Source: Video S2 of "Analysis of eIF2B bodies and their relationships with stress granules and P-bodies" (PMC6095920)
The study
The authors image budding yeast (Saccharomyces cerevisiae) carrying fluorescently tagged subunits of the translation initiation factor eIF2B, and examine how assemblies called eIF2B bodies (scored as foci or fibers) respond to changes in glucose supply and relate to other cytoplasmic assemblies.

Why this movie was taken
It follows eIF2B localization and cytoplasmic pH in the same living cells. Cells express GCD1, an eIF2B subunit, tagged with GFP at its own gene (green), and carry a plasmid encoding the red fluorescent cytoplasmic pH sensor pHuji (shown in magenta; dimmer when pH is lower). A log-phase culture was starved of glucose for 30 min and placed under an agarose pad; a 10% glucose solution was then added to the pad. Single-plane spinning disc confocal, 100x, one merged panel, one frame every 15 s for 15 min after glucose addition. A scale bar is drawn but its length is not stated for this movie.

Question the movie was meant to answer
After glucose is returned to starved cells, what happens to GCD1-GFP localization and to the pHuji signal, when, and how do the two compare within individual cells?

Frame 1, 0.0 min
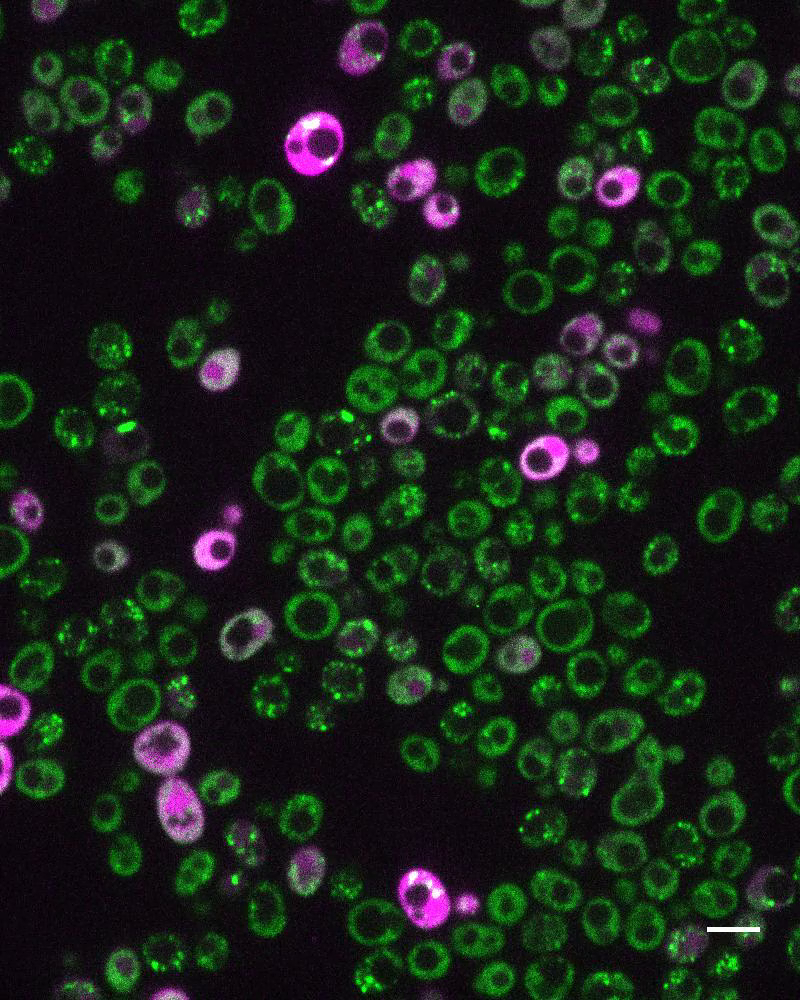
GCD1 is the gamma subunit of eIF2B, the exchange factor that reloads eIF2 with GTP so that it can deliver initiator tRNA to ribosomes. Well-fed yeast burn glucose for ATP, part of which powers the plasma membrane proton pump Pma1 and keeps the cytosol near neutral. Other work shows that acute glucose loss stalls this pump, acidifies the cytosol, halts most translation initiation and promotes eIF2B assembly into filaments. The experiment asks whether restored glucose reverses acidification and assembly together, and in what order.

After 30 min of starvation, the population is mixed. Many cells hold GCD1 in several small cytoplasmic foci, and a few carry large, elongated bodies that may be bundled filaments. Many others keep it largely diffuse around a dark vacuole, although a single optical plane can miss bodies above or below it. pHuji fills cytoplasm and probably nucleus, since some cells show a pHuji-rich patch poor in GCD1. Only a minority express the sensor clearly, and its level varies widely, probably with plasmid copy number. Brightness therefore cannot rank cells by pH; each cell must be compared with itself. Strongly pHuji-positive cells include some with bright GCD1 bodies, so both readouts can be followed there.

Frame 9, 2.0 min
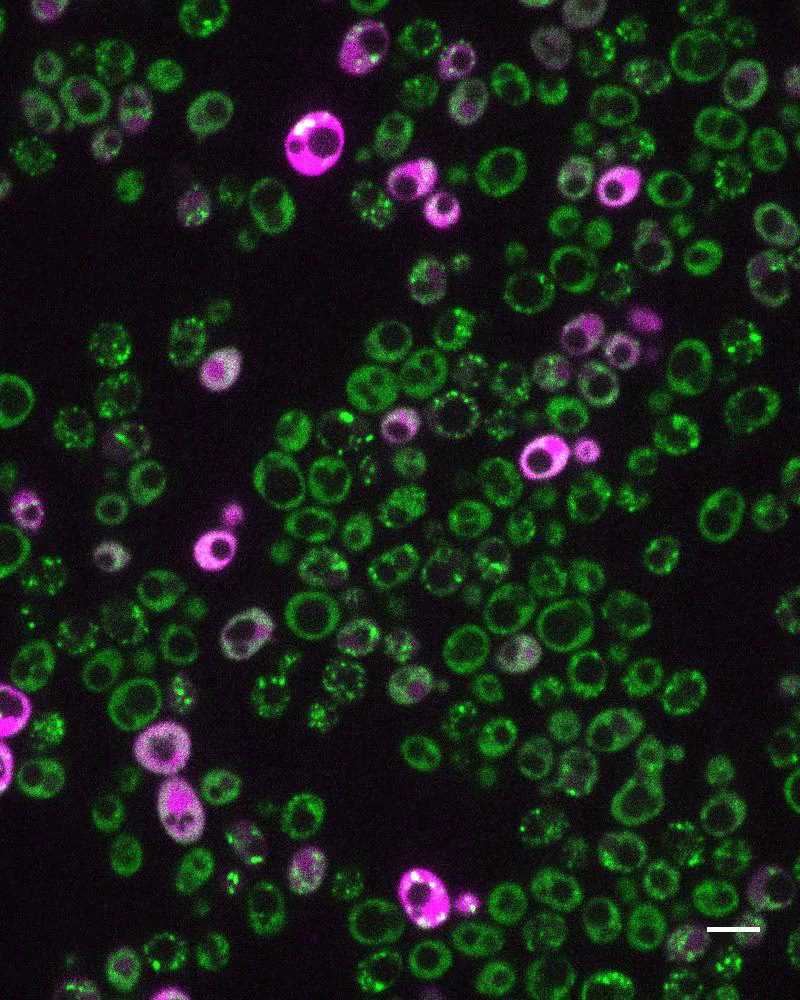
The cells still behave as starved: two minutes into the recording, eIF2B remains assembled and there is no sustained pHuji brightening that would report recovery of cytosolic pH. Most cells that began with GCD1 foci still have them, and cells with diffuse GCD1 largely remain diffuse. Individual foci shift and brighten or fade between frames, as expected for small mobile bodies crossing a thin optical plane, so this is not evidence of assembly or dissolution.

One large elongated body, in a weakly pHuji-positive cell, has faded to a faint streak, while the bright body in a nearby cell persists. The first may be dissolving, but tilting or drifting out of focus explains it equally well.

The lack of response probably reflects, at least partly, the time glucose needs to diffuse through the agarose. Uptake, ATP recovery and renewed proton pumping could add delay, so neither readout can yet be placed first.

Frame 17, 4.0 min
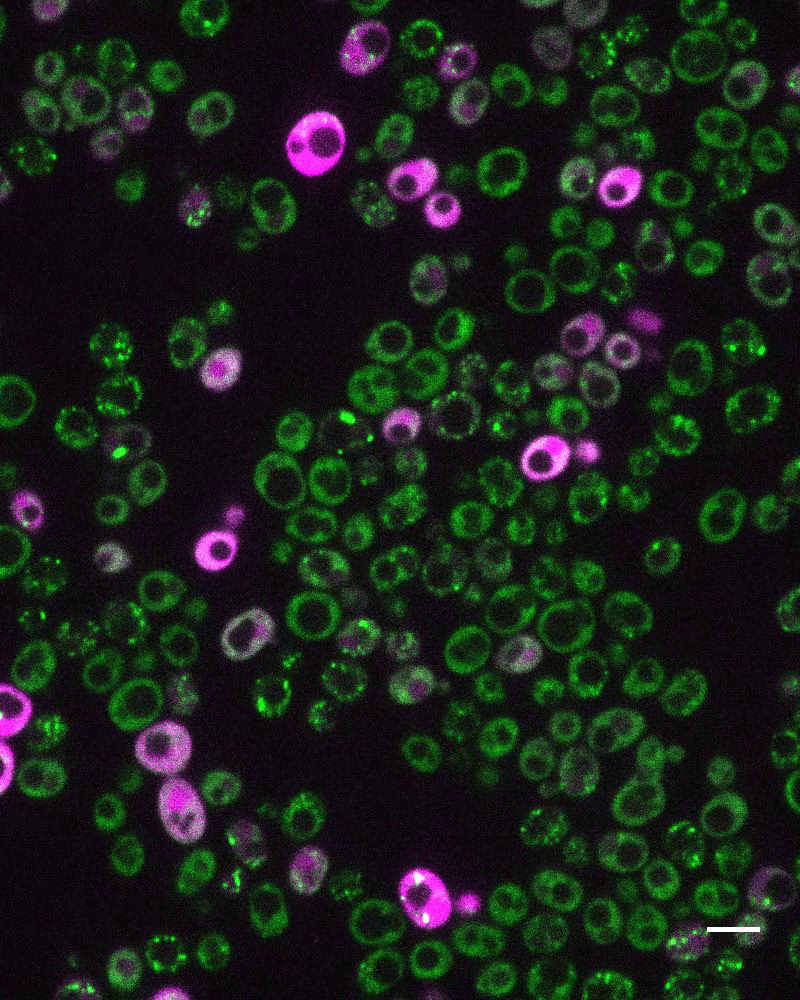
EIF2B may be starting to disassemble in a subset of cells, while most of the population still looks starved. Several cells that carried small GCD1 foci now show fewer or fainter ones against a smoother cytoplasmic signal, especially in the central cluster. Neighbouring cells keep theirs, and foci still flicker as they cross the optical plane, so this early loss is tentative. If real, it would mean eIF2B is returning to the soluble pool, with cells responding at different times.

The large body that had faded to a streak is bright again, so that fading was most likely movement out of the plane rather than dissolution. It and the neighbouring large body persist.

A few pHuji-positive cells look slightly brighter, perhaps the first recovery of cytosolic pH, but focus could explain this, and the brightest cells look near saturation and could hide a rise. One of these has lost most of its bright GCD1 signal near the cell edge since about 3.2 min. The order of the two responses remains unresolved.

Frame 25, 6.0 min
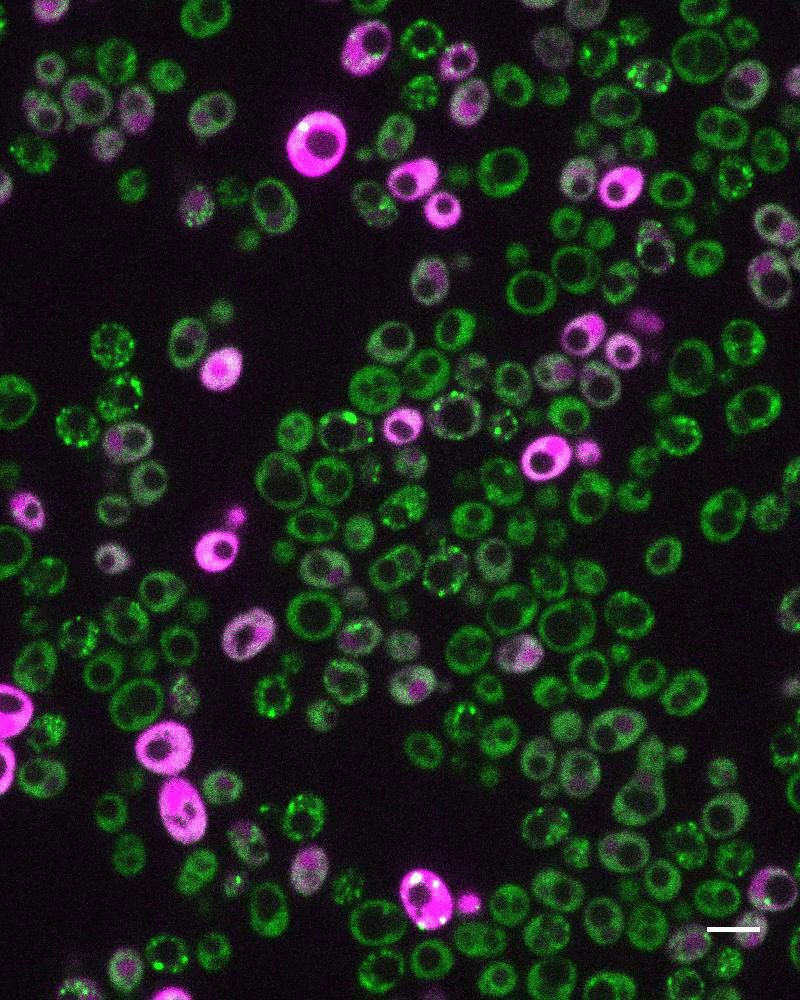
EIF2B is disassembling in a subset of cells, and cytosolic pH begins to recover at about the same time. pHuji brightens slowly from about 4.2 min and clearly from 5, most evidently in the touching pair and the oval cell nearby, where GCD1 changes little, so focus does not explain it. Glucose has probably reached these cells and restored ATP, letting Pma1 expel protons.

The large body that earlier moved in and out of focus shrinks from about 4.8 min and is gone by 5.2. Diffuse GCD1 in that cell rises from about 4.2, pointing to release of subunits rather than drift, although higher pH may also brighten GFP slightly. pHuji there has barely risen when the body goes, then more than doubles by 6.0. In all, about 14 of 36 measurable expressing cells lose their initial foci while pHuji is still near its starved level. In these cells disassembly does not wait for a visible pH rise, but pHuji has a pKa near 7.7 (PMC7930027) and would under-report early steps from acid pH.

Other cells keep their foci. The neighbouring large body is smaller, with brighter cytoplasm around it, and the brightest pHuji cell shows its peripheral bodies again from 4.8 min, so their earlier loss was probably focus. Another strongly pHuji-positive cell, beside a small bud, still holds several bright bodies.

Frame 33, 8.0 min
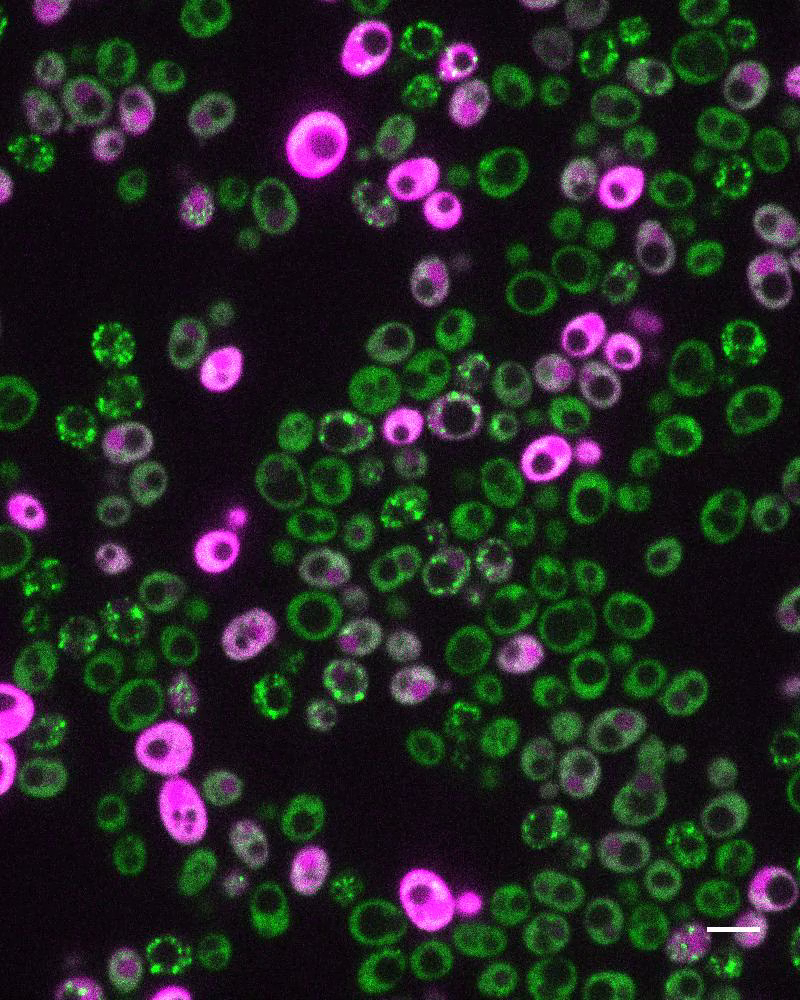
EIF2B is redistributing in both directions: some cells dissolve it while others rebuild or brighten their foci. The number of cells with foci falls only slowly, but remaining foci become brighter, so the total bright focal signal rises by about half between 5.5 and 7.5 min. A few cells, nearly smooth at 6.0 min, hold several foci by 7.0 to 8.0. Nearly all of these had carried foci during starvation, whereas the roughly three dozen tracked cells that began smooth have stayed smooth. This looks like renewed assembly in cells that were already prone to it. Sugar phosphorylation may briefly drain ATP or lower pH as glucose arrives, but that is a guess.

In the strongly pHuji-positive cell beside a small bud, the GCD1 bodies are bright until 7.2 min and faint by 7.8. The remaining large body in the central cluster persists at 8.0 and is joined by several small foci. Elsewhere, one pHuji-positive cell keeps its foci at 7.8 min and is smooth 15 s later, so dissolution can be abrupt.

pHuji now rises at its steepest in many expressing cells, including the large-vacuole cell next to that body, which keeps bright foci around its vacuole through 8.0 min. Partial pH recovery therefore does not immediately dissolve foci.

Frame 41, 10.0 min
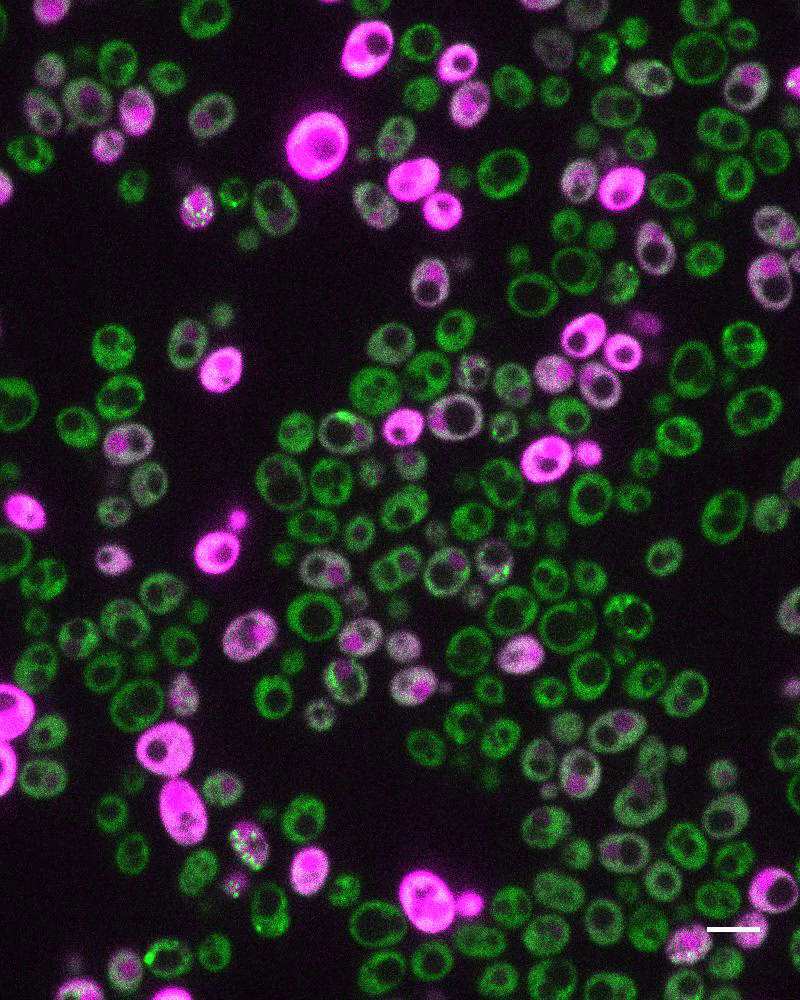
Most focus-bearing cells now return eIF2B to the soluble pool, and the share of cells with distinct foci falls severalfold. Each clears at its own moment but quickly: the large-vacuole cell in the central cluster loses its ring of foci between 8.0 and 8.2 min, a densely focal cell nearby is smooth by 8.8, and a cell beside the touching pHuji-positive cells near the top goes from bright foci to smooth between 8.5 and 8.8. Because so many cells lose foci and keep an even cytoplasmic GCD1 signal, drift out of focus is a poor explanation.

The last large body in the central cluster stays bright to 9.0, together with small foci, then largely disperses by 9.5; a brief bright patch returns at 10.0. The strongly pHuji-positive cell with the small bud also shows bright spots once more at 9.0 that are gone 15 s later.

A minority rebuild foci. One pHuji-positive cell that had lost its starvation foci by about 5.2 min and was smooth at 8.0 holds several bright ones by 10.0, and another, cleared at 8.2, has them again. pHuji keeps rising substantially, by roughly a fifth to a half in several unsaturated cells, including the one that rebuilds foci. That gives no support to my guess that a pH drop drives assembly. Energy supply or returning translation factors may set each cell's timing instead.

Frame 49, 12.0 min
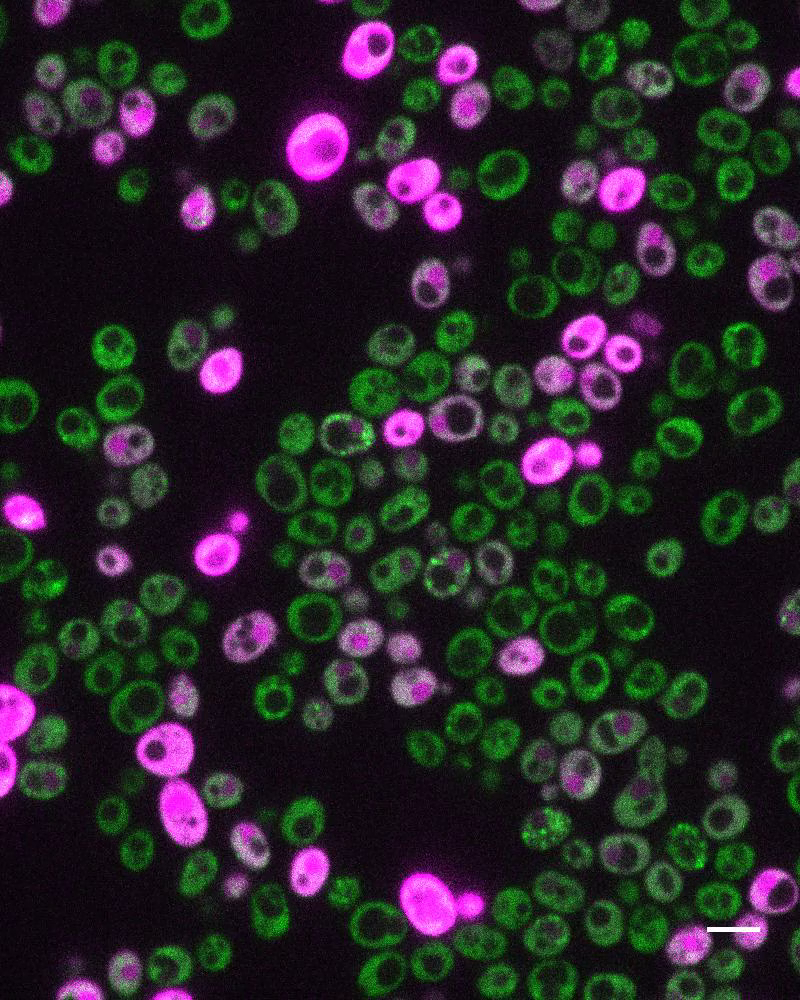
Most cells now keep eIF2B in the soluble pool, and the remaining foci look like brief episodes that individual cells pass through, some of them more than once. The pHuji-positive cell that had rebuilt foci by 10.0 min holds them to about 11.5 and is smooth by 12.0. A second pHuji-positive cell in the central cluster clears by about 11.5, and the bright GCD1 patch in a cell at the edge of that cluster persists to 11.0 before dispersing. One cell just below the cluster, focal at 8.5 and smooth at 10.0, has foci again from about 11.0 to 11.5 and none by 11.8, supporting a reversible phase lasting only a minute or two.

Three cells assemble late: the cluster-edge cell that once held the large body, a pHuji-expressing cell deeper in the cluster, and one farther below gain multiple foci by 11.5 to 12.0. All three had carried foci until 8 to 10 min and then become smooth, so this is a second round of assembly after a clear interval, not a delayed first response.

pHuji rises only slightly in most cells and does not dim noticeably in the late-forming cells that express it. Bulk acidification therefore seems an unlikely trigger; fluctuating ATP or eIF2B's regulatory state could be, but neither is measured here.

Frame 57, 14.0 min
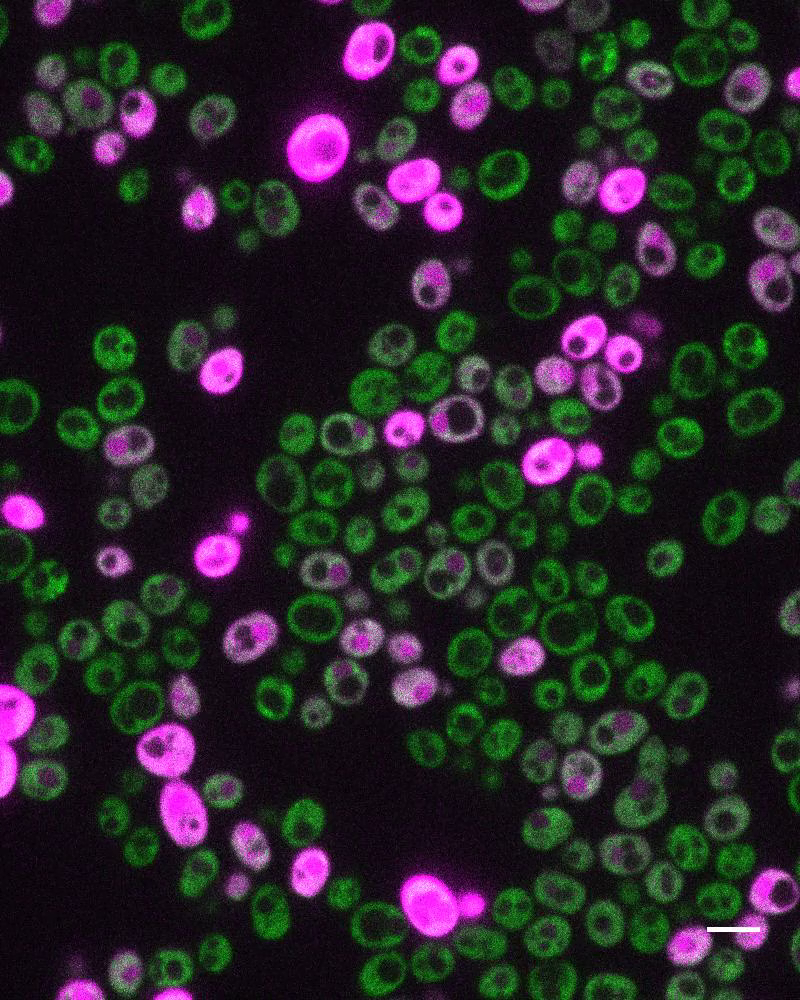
EIF2B is now almost entirely soluble across the population. The three cells in their second round dissolve their foci in turn: the pHuji-expressing cell deep in the central cluster is nearly smooth by 12.2 min, the one at the cluster's edge keeps peripheral foci until 12.2 and has lost most by 12.5, and the cell below the cluster fades to smooth between about 12.2 and 12.8. GCD1 stays evenly visible in their cytoplasm, which fits release rather than loss of the protein.

A few more cells, mainly at the left margin, show foci from about 12.8 to 13.5 min and are mostly smooth by 13.8. These too are repeats: the same cells were full of foci at 8.0 to 9.0 and had cleared by about 9.8. One cell near the top still has uneven bright patches at 14.0. The second rounds are weaker than the first and last about a minute, so cells that have already dispersed eIF2B can briefly tip back toward assembly. Late foci therefore cannot be explained only by cells resuming metabolism at different times; fluctuating energy supply is one possible cause, which nothing here reports.

pHuji is nearly level, suggesting that cytosolic pH has plateaued, although the brightest cells may be saturated. Late foci therefore come and go without a visible pH swing at this sampling.

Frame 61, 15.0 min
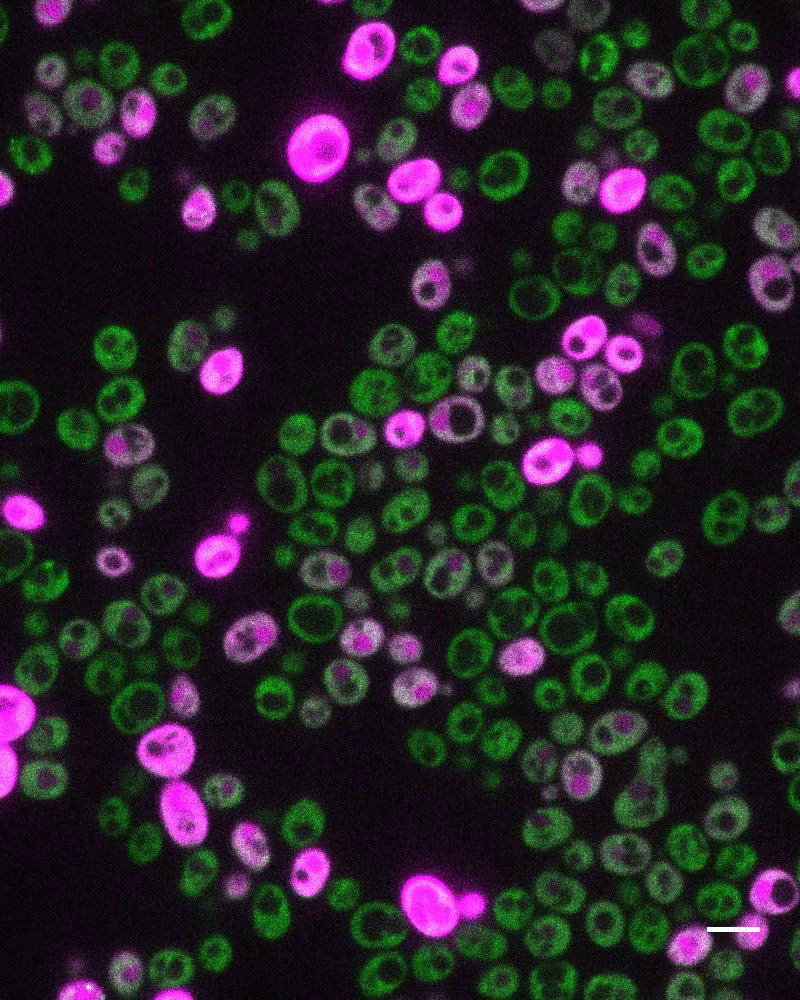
The population has settled into its recovered state: eIF2B stays soluble and cytosolic pH holds its plateau. GCD1 remains smooth around the vacuoles in nearly all cells, including those that cleared twice, and no new wave of foci appears. The cell near the top still has uneven, concentrated GCD1 at 15.0 min, but its patches are broad and weaker than its earlier foci, so dense cytoplasm squeezed beside the vacuole is as likely as a remaining assembly. GCD1 is sparse in the pHuji-rich patches, as expected if these are nuclei and released eIF2B stays cytoplasmic. pHuji shows no sustained change, though saturation hides the brightest cells.

Across the movie, pHuji rises from about 4 min, most steeply between 5 and 9, then levels off. eIF2B clears cell by cell from about 3.5 min, mostly by 10, with brief renewed assembly in some cells. About a third of measurable expressing cells lost their first foci before pHuji visibly rose, while many others kept or rebuilt foci as it rose. A visible pHuji rise is therefore neither needed for disassembly to start nor enough to finish it at once; restored energy probably contributes to both. Soluble eIF2B alone does not show that translation has resumed.

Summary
Yeast cells depend on glucose-derived energy to expel protons and to regulate translation factors such as eIF2B. In other work, starvation acidifies the cytosol and promotes eIF2B assembly, and the assemblies dissolve within 10 min of nutrient return (PMC7358136). After 30 min without glucose, these cells were mixed: many held GCD1 in small foci, a few in large bodies, and many kept it diffuse. Little changed for about 3.5 min, probably while glucose diffused through the agarose. Foci then thinned in many cells, and from about 4 min pHuji began to brighten in expressing cells, most steeply between 5 and 9 min, reporting cytosolic pH recovery, most likely through renewed Pma1 activity. One large body was gone by 5.2 min; its neighbour lasted to about 9. Around 6.5 to 8.5 min foci brightened, or re-formed in cells that had lost them, before most cells cleared by 10 min, often within 15 to 30 s. A few cells assembled foci again for about a minute, as late as 13 min. Diffuse GCD1 persisted in cleared cells, which fits release of subunits. By 15 min eIF2B was almost entirely soluble and pHuji had levelled off.

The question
The movie answers this partly. It clearly shows GCD1 changing from foci and large bodies to diffuse cytoplasm (compare 0, 8, 10 and 15 min), while pHuji rises from about 4 min (compare 4 and 8 min) and plateaus by about 11 to 12. The two overlap in time across the population, but the link within individual cells is loose. Of 36 expressing cells with foci and usable pHuji, 14 first lost them while pHuji was still near its starved level. Many others held foci until roughly half or more of the pHuji rise was complete, and some rebuilt foci later still. There is thus no fixed order. Causality and absolute pH remain open, because pHuji is uncalibrated and, with a pKa near 7.7 (PMC7930027), insensitive to early recovery from acid pH; the brightest cells saturate, many cells lack clear sensor signal, and one plane misses bodies.

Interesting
1. Some cells lost their starvation foci, then rebuilt them during recovery and lost them again within minutes. Nearly all had been focal at the start; none of 36 cells that began smooth did this. At least one cell in the companion GCD2-GFP movie, recorded without the pH sensor, behaves the same way. A temporary ATP dip or a change in eIF2B regulation could drive this. I am fairly sure of the foci, unsure of the cause. Test: z-stacks with an ATP sensor, and mutants in sugar phosphorylation or eIF2 phosphorylation (Gcn2).

2. Several cells went through a further round: foci dispersed at 8 to 10 min and returned at about 11.5 to 13.5 min, as at the left margin and in the central-cluster cell that held the long-lived large body. In that cell, small foci joined the body at 8 min before both dispersed. Recovering metabolism may overshoot or oscillate. I am fairly sure of the repeats, speculative about the source. Test: fast 3D imaging with an ATP sensor, and photoconvertible GCD1 to ask whether the same subunits reassemble.

3. Cells under the same pad respond minutes apart, even neighbours, so uneven glucose delivery alone is unlikely. Differences in energy reserves or cell-cycle stage may set the timing. I am sure of the asynchrony, speculative about its source. Test: microfluidic glucose switching with ratiometric pH, ATP and cell-cycle reporters.

